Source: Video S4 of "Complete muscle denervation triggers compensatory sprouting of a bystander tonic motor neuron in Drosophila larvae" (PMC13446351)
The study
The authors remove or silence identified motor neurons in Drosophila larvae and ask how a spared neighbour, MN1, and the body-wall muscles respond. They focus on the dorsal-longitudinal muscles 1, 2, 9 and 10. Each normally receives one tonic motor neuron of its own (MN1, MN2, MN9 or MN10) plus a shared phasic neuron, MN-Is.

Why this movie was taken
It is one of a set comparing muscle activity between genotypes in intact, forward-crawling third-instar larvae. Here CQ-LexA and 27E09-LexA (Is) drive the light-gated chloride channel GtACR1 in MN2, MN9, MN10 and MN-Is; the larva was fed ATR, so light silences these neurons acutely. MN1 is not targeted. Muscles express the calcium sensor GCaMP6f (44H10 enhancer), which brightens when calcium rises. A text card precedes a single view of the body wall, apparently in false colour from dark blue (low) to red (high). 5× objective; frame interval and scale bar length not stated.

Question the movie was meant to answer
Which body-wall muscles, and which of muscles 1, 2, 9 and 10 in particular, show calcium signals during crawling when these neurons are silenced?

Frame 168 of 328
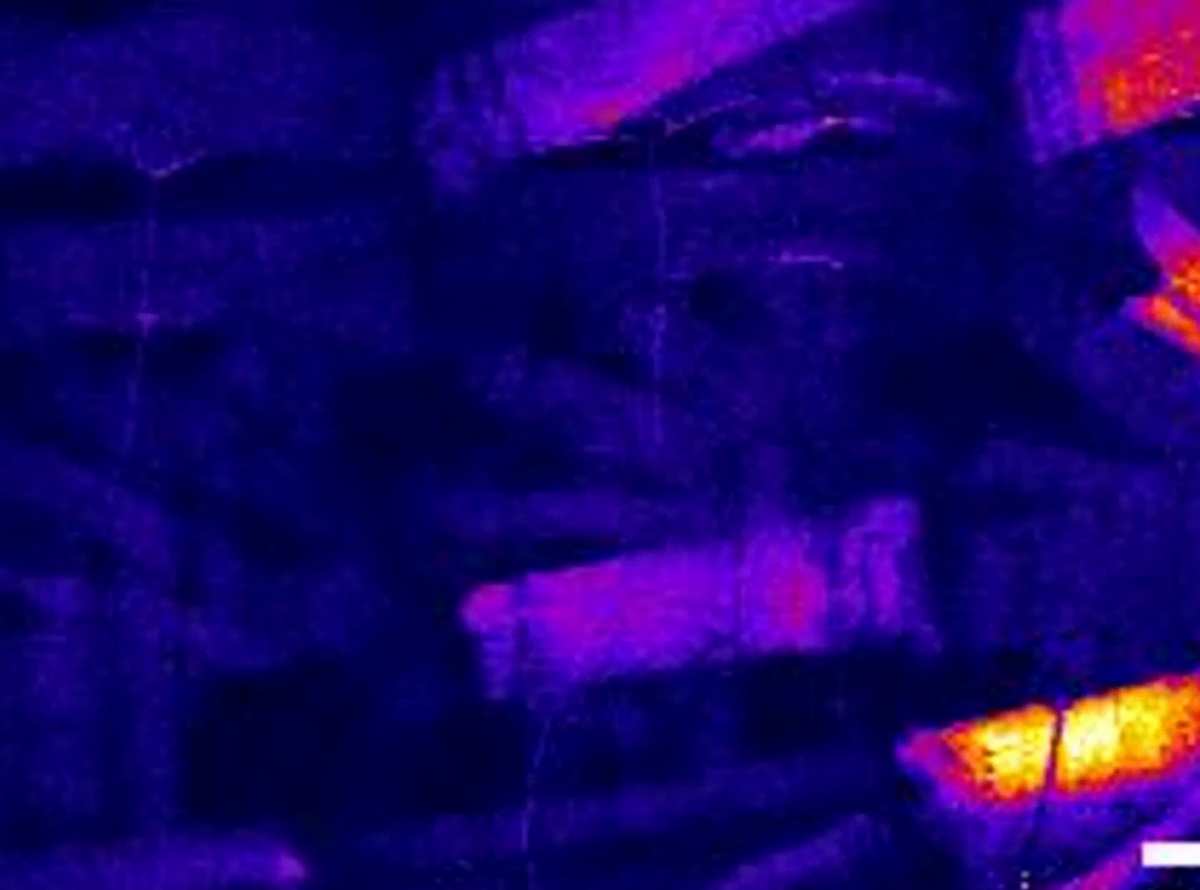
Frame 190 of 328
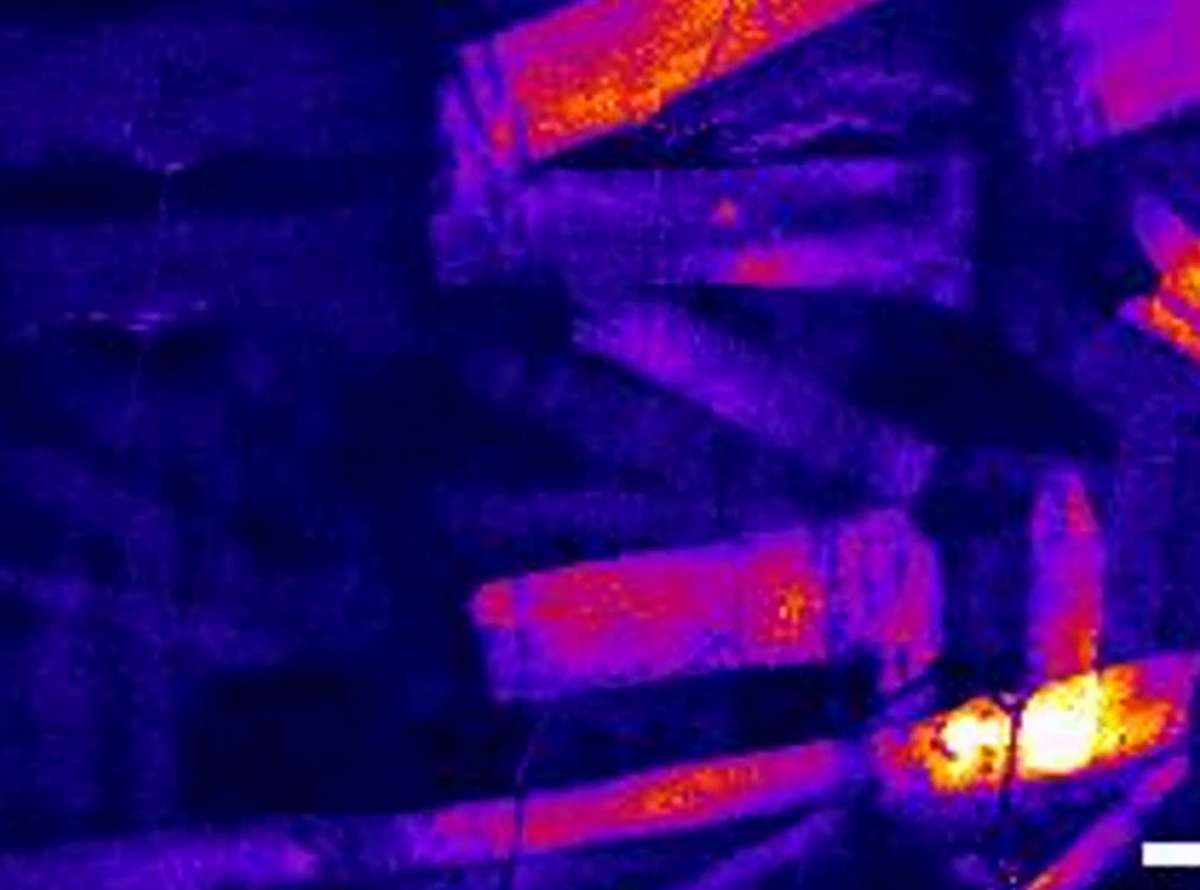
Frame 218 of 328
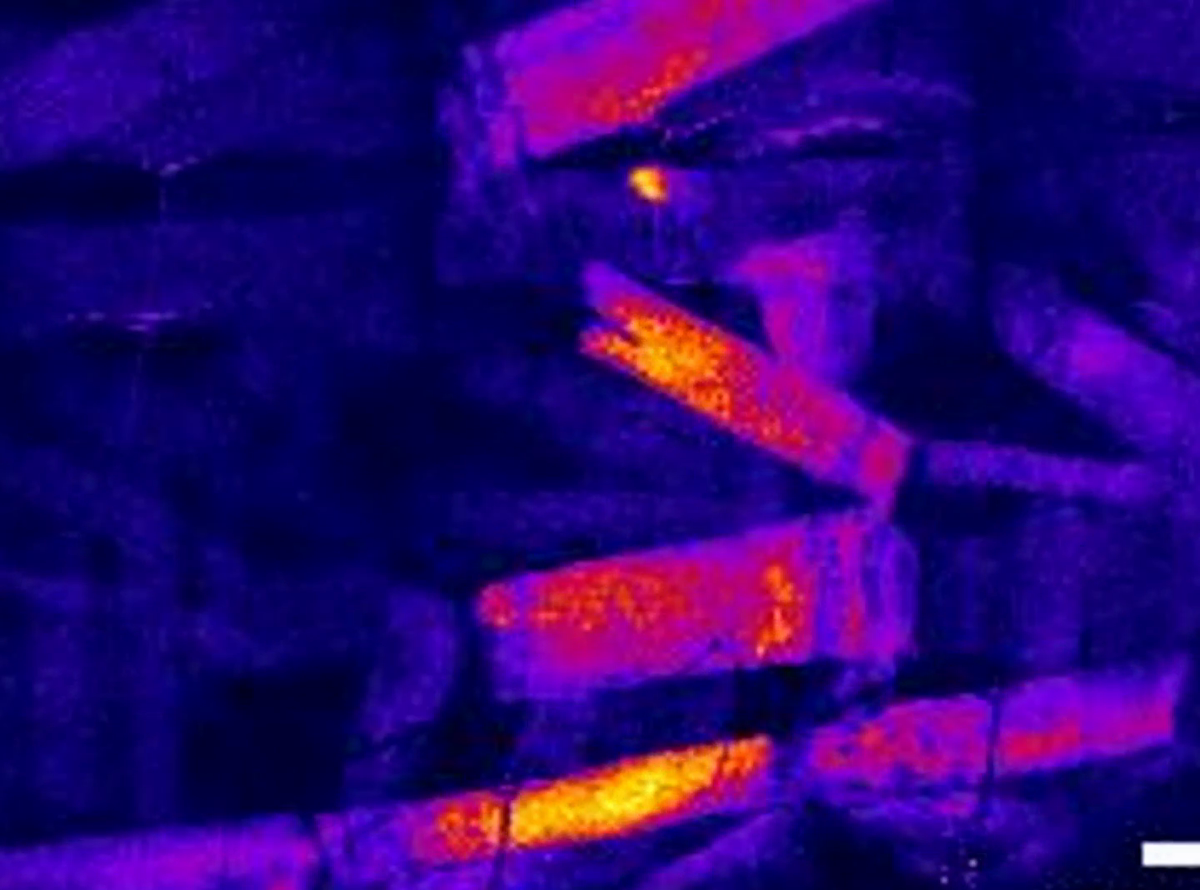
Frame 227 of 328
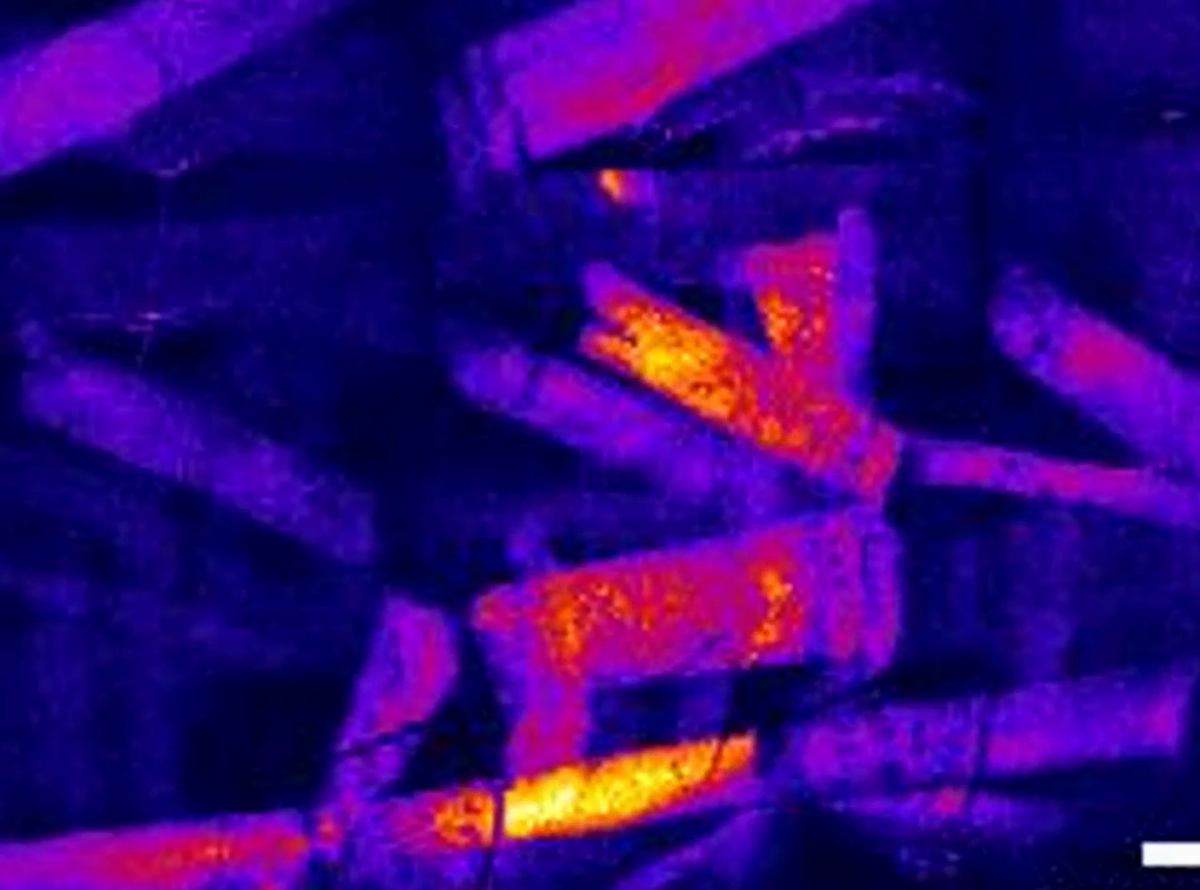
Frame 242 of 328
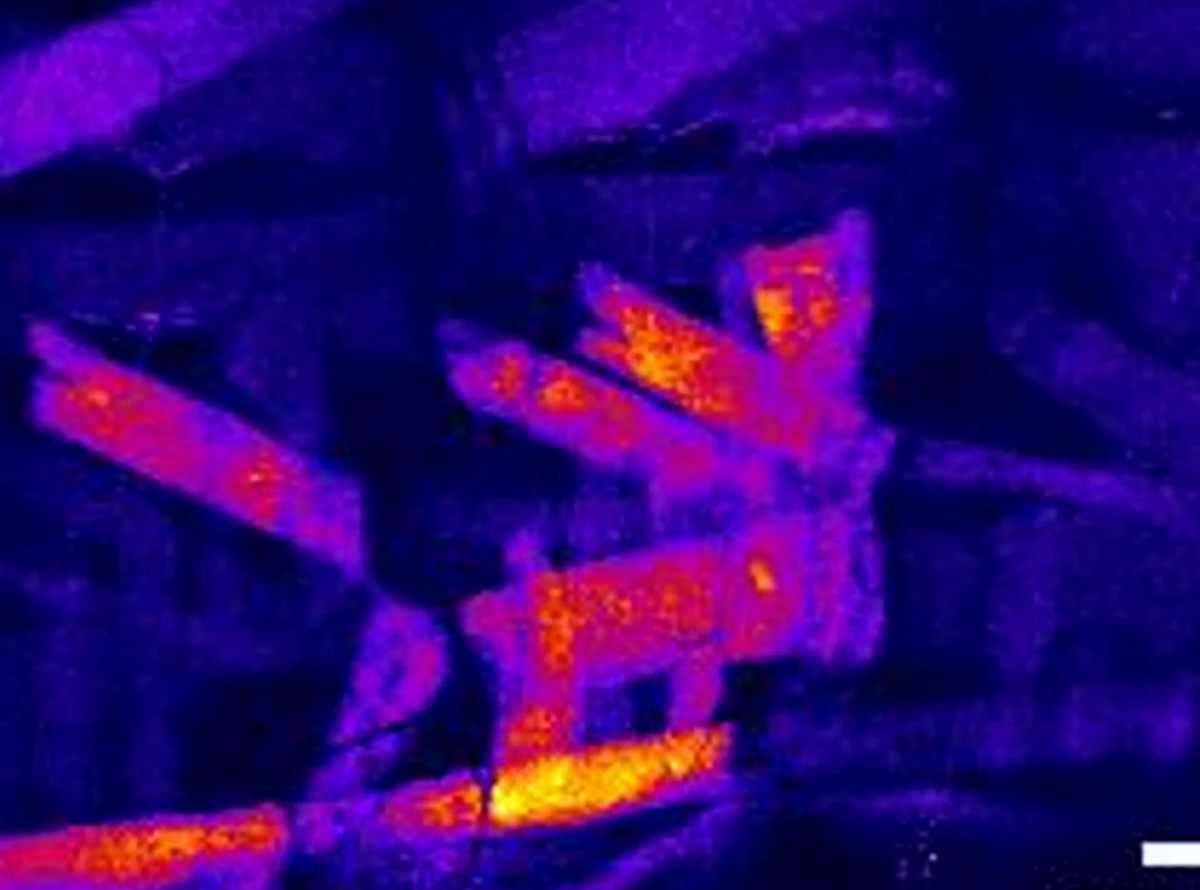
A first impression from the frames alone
A broad lateral fibre leads the wave in the middle segment and has no active counterpart in either neighbouring segment. Seen: this broad fibre starts at about 158-168, before or with muscle 1 and ahead of the same segment's ventral longitudinal and oblique fibres. It stays raised until about 255-261, one of the longest bursts in view. Other fibres (obliques, steep oblique, border fibre, thin lengthwise fibre) recur one segment on, but no broad fibre lights up at the matching place in the farthest segment, although most of that place is in view. Its transverse fibres there are uncovered even when bright. The visible part of the neighbouring segment shows none either. Inference: the fibre could be an extra or enlarged lateral longitudinal muscle, its homologue could be missing or never recruited elsewhere, or homologues could lie out of focus. Background does not predict a segment-specific muscle. If innervation is abnormal here, this segment is a less secure test case.

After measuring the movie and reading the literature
A side muscle works in only one segment
The 'extra' muscle is most likely an ordinary side muscle (muscle 4) that lit in one of three segments in this larva; the genetic silencer may also hit that muscle's nerve cell and fail in the middle segment, but this cause is untested.

Each abdominal hemisegment of a fly larva has one broad lengthwise muscle on its flank, muscle 4 (LL1). The first reader saw such a fibre light in only the middle segment and asked whether it was an extra muscle.

What could not be tested comes first: no image of GtACR1 in the relevant axons, no muscle stain and only one wave are available, so the cause is inferred.

The observation holds in the pixels. The fibre lights in 1 of 3 segments. In the middle it rises about 5.5-fold over frames 166-262, barely before muscle 1 (170) and before the ventral (186) and oblique (194) fibres. At the matching right and left places nothing rises before the transverse fibres light, although other muscles there are active.

The interpretation is only partly right. The same fibre lights in 2 of 2 judged segments of the control S1 and 3 of 3 of S2, so it is a normal repeated muscle. Published forward order also puts muscle 4 before muscle 1. Its lead over ventral fibres does not repeat in S1 or S2, where it starts with or after them.

Why the neighbours are quiet is less certain. Resting images show a dim band at about the right place in the right segment. On the left, the edge probably belongs to a thin neighbouring fibre and part of the expected area is at background, so a missing or displaced muscle there remains possible.

The paper says CQ targets the neurons of muscles 2, 9 and 10. The paper that made CQ2-lexA lists it as U1-U5, and U5 supplies muscle 4. Muscle 4 could therefore be silenced too, with an escape in the middle. A second sign agrees: the muscle 2/10 area brightens about 0.9-1.0-fold there, against 0.05 left and 0.16 right. The right segment, with a strong muscle 1, argues against scattered light; the left, with a weaker one, argues less.

Evidence against is real. S2 also uses CQ, to kill the neurons, yet muscle 4 is active in 3 of 3 segments; S7 shows 0 of 2 by eye. Over CQ larvae that makes 4 of 8. Coverage of U5 would have to vary between animals and segments.

The middle segment is the one carrying the labelled boxes, so it is a slightly less clean example of silencing. The contrast with muscle 1 (3.8-fold) stands. Figure 4A prints stills of the fibre without comment, and 4B omits muscle 4. A direct test is to image GtACR1-EGFP in U5 axons and score muscle 4 by segment, with and without ATR, over several waves.

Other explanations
1. Muscle 4 missing or displaced in one or both flanking segments: about 20%. For: background-level gap in the left expected area. Against: dim band on the right. The opposite form, an extra muscle in the middle, is opposed by 5 of 5 segments in S1/S2: under 3%.
2. Homologues outside the field or focal plane: about 12%. For: left segment cropped, right one cut by the frame edge, widefield 5x view. Against: neighbouring fibres there are sharp.
3. Wave-to-wave non-recruitment unrelated to the silencer: about 8%. For: only one wave. Against: serial recruitment in S1 and S2.
4. Uneven light or silencing not due to driver expression: about 5%. It would also explain muscles 2/10; untested.
5. Display or splice artefact: under 2%. Traces are smooth and other fibres recur one segment on.

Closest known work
Nearest, opened by passages: PMC6994239. It gives MN4 = U5 -> muscle 4 (LL1), CQ2-lexA = U1-U5, and forward order: muscles 2, 10 in F1; 3, 4, 9 in F2; 1 in F3; 21-23 in F4. Same: the muscle, its driver and its timing ahead of muscle 1. Differs: no silencing, no segment-specific loss. Left as new: muscle 4 active in 1 of 3 segments under CQ/Is silencing, with a weak muscle 2/10 response in that same segment.
PMC7242025 (opened by passages): U4 -> muscle 3, U5 -> muscle 4; loss of these neurons removes the synapses. No CQ silencing.
PMC7388218 (opened): U1-U5 lineage only. PMC6385990 (opened): Ib/Is drivers; passages read do not discuss CQ. PMC7424871 and PMC9439677: listing only, not opened.

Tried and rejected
Extra-muscle reading: rejected by 5 of 5 segments in S1/S2. Resting outlines as proof that the flanking muscles exist: tried, not decisive, and partly adverse on the left. Light scatter as the cause of the muscle 2/10 rise: disfavoured by the right segment, only weakly by the left. The late rises in the expected boxes were rejected as muscle 4 because they follow the transverse fibres. A general lead of muscle 4 over ventral fibres: not repeated in S1/S2. Muscle 3 silencing: by eye only, not claimed. S7 was judged by eye (its decoding did not finish); S5 was too dim; S3 was not opened (limit of five).

